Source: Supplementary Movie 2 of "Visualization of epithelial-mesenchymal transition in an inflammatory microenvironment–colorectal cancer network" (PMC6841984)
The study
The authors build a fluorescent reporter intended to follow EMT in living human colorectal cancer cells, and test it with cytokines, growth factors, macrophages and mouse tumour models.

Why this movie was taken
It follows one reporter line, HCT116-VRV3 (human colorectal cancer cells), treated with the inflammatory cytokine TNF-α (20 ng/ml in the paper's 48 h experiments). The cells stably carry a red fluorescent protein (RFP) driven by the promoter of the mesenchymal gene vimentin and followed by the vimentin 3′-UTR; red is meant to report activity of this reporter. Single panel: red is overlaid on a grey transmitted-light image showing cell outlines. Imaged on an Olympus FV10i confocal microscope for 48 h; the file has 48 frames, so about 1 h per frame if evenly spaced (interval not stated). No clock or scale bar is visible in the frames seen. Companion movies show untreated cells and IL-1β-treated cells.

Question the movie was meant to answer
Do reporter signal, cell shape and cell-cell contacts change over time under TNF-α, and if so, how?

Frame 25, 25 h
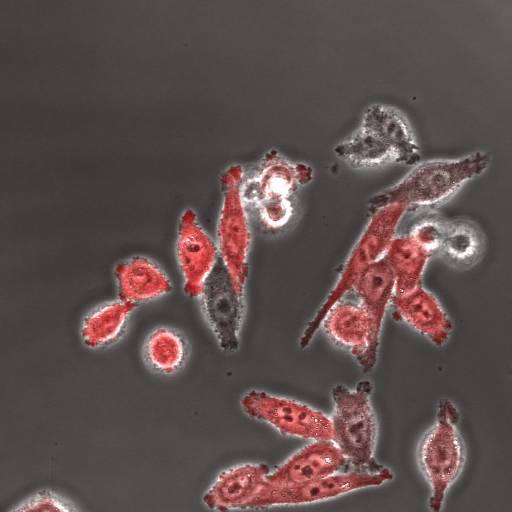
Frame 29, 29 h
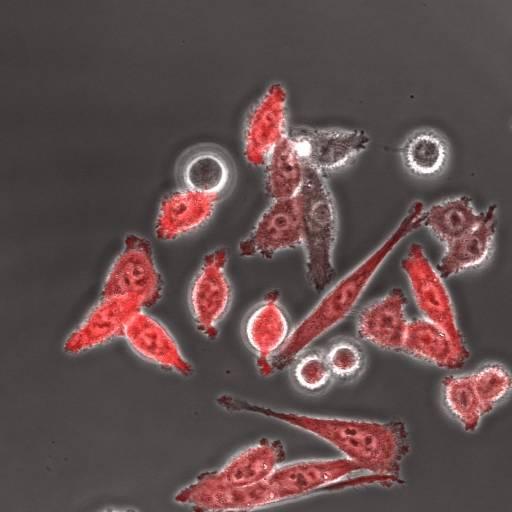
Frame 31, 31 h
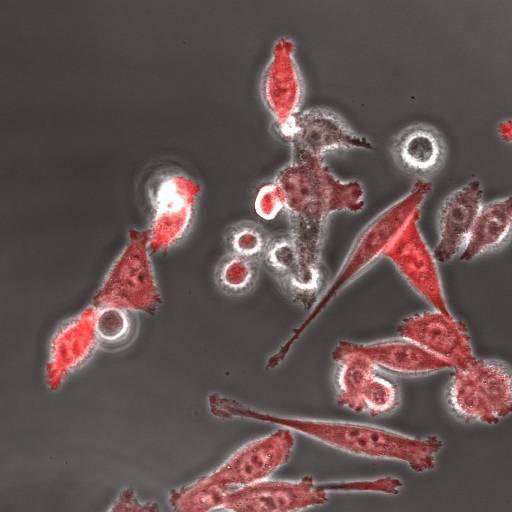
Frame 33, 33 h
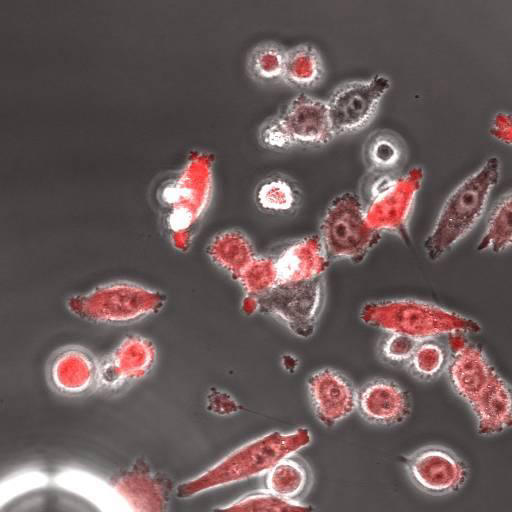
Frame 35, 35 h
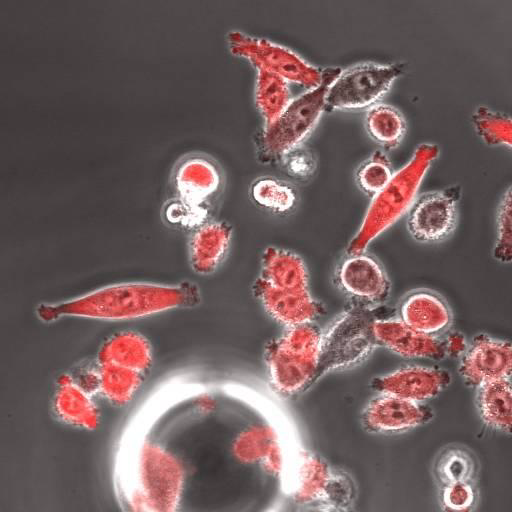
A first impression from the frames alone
Reporter-dark cells are flanked or cupped by reporter-bright neighbours for hours before they collapse. Seen: one dark cell was squeezed between two RFP-positive spindles at 25-27 h, was a sphere on a bright cell at 29 h, and had collapsed by 30-31 h. The other was capped and flanked by bright cells at 37-40 h, lay inside a C-shaped bright cell at 41 h, stayed against it at 42-43 h, and was granular and refractile at 44 h. The bright partner then straightened and moved off. Inference: compression or contact-dependent elimination of non-responding cells (cell competition), an aborted cell-in-cell event, or bright cells contacting cells that were already sick. The notes reject engulfment and record the deaths, but do not connect the two histories of contact. Two cells cannot establish a pattern.

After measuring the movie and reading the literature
Two dark cells die beside bright neighbours
Two colon cancer cells with almost no red EMT-reporter signal were pressed against bright red cells and later died, but of five dark or dim cells we saw held this way only two clearly died, so the movies do not show that the neighbours killed them.

What is missing comes first: no death rate for held versus unheld dark cells could be measured, and there is no death or DNA marker. Whether bright cells kill dark ones is therefore untested here.

The movie shows HCT116 cells scattering under TNF-α while a vimentin-driven red reporter comes on in most cells. Two cells that stayed almost unlit were held by bright neighbours and later died. Both histories are in the pixels, but neither is a steady embrace. Cell 1 had up to 71% of its outline close to red at frame 27, then rounded at the top of the pair, was a clean sphere touching one cell at 29, and broke up at 30, after the squeeze had eased. It resembles the mitotic spheres around it; mitosis is an inference. Cell 2 had 69% contact at 37, then mostly 18-44% as neighbours changed, was granular from about 38 and collapsed by 44. It had probably touched red cells since about 27.

Dropping the same outlines at random against red cells gave medians of 21-26% and 95th percentiles of 44-58%. Three of ten frames exceed that range and seven do not. The peaks are real but brief.

I picked out five low-reporter cells held by brighter ones. Two died. One dark cell in the IL-1β movie lay between red cells, rounded, and probably respread. One dim, not dark, cell in the main movie was cupped with 51-58% contact, rounded, and had not visibly collapsed by 45; its later fate is uncertain. One dark IL-1β cell, pinched at 33-40 and still spread at 41, is unresolved: a large granular sphere lies near its later position at 45-48 and may be it dying, which counts against my reading. Also seen: a dark IL-1β cell rounded persistently without being wrapped, and one strongly red cell in the main movie died.

The passages of the source paper that I read do not discuss these events, though its 24 h still includes cell 1. The nearest known result is mitotic entosis in adherent HCT116; internalisation is not shown here. Mechanical competition in MDCK requires full surrounding and compaction, which this sparse culture lacks.

My reading, about 70%, is chance contact plus deaths of unknown cause. Contact killing stays possible at about 5-8%. The claim covers these few cells only, not dark cells in general.

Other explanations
Compression killing or cell competition (about 8%). For: both cells were tightly held once, then died; one IL-1β cell may repeat this. Against: peak contact came about 3 h (cell 1) and 7 h (cell 2) before collapse; cell 1 collapsed after release; 1 held dark cell probably recovered; a bright cell died too.

Mitotic entosis, aborted cell-in-cell, or uptake of the corpse of cell 1 (about 10%). For: a sphere on an adherent cell, then refractile material within a crescent-shaped red cell at 31-34. Against: collapse at 30 was outside; hourly two-dimensional frames cannot show internalisation.

Already sick cells or TNF-α death, contact incidental (about 12%; shades into the best explanation). For: cell 2 granular from about 38. Against: no death marker; sickness before contact is not shown.

Artefact: rejected for the events, but 'wrapped' and 'lying over' cannot be told apart.

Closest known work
Nearest: PMC5505699 (passages opened): mitotic entosis in adherent HCT116, a dividing cell internalised by an adherent neighbour. Same: cell line, rounding cell against an adherent one. Differs: internalisation shown there, not here; no reporter or TNF-α.

PMC4848481 (passages opened): mechanical competition in MDCK; scribble-knockdown cells die when fully surrounded and compacted, contact alone is not enough. Differs: sparse culture here, never compacted.

PMC10928192 and PMC6695441 (search openings only): mixed single-cell fates after TNF; non-professional phagocytosis.

What is left as new: only that the two cells that died were reporter-dark, which n=2 cannot make into a finding.

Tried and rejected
Contact fraction against random placement; search for held survivors, unheld rounding and bright deaths. My own first draft said that the dim cell at 41-44 was alive at 48 and that the pinched IL-1β cell stayed alive; a check does not secure either, and both are now withdrawn. A dark isolated sphere at 28-31 in the main movie may respread at 32-33; identity uncertain, not used. Field-wide death rates by reporter level were not measured: dark cells cannot be segmented reliably from the overlay and hourly tracks break.

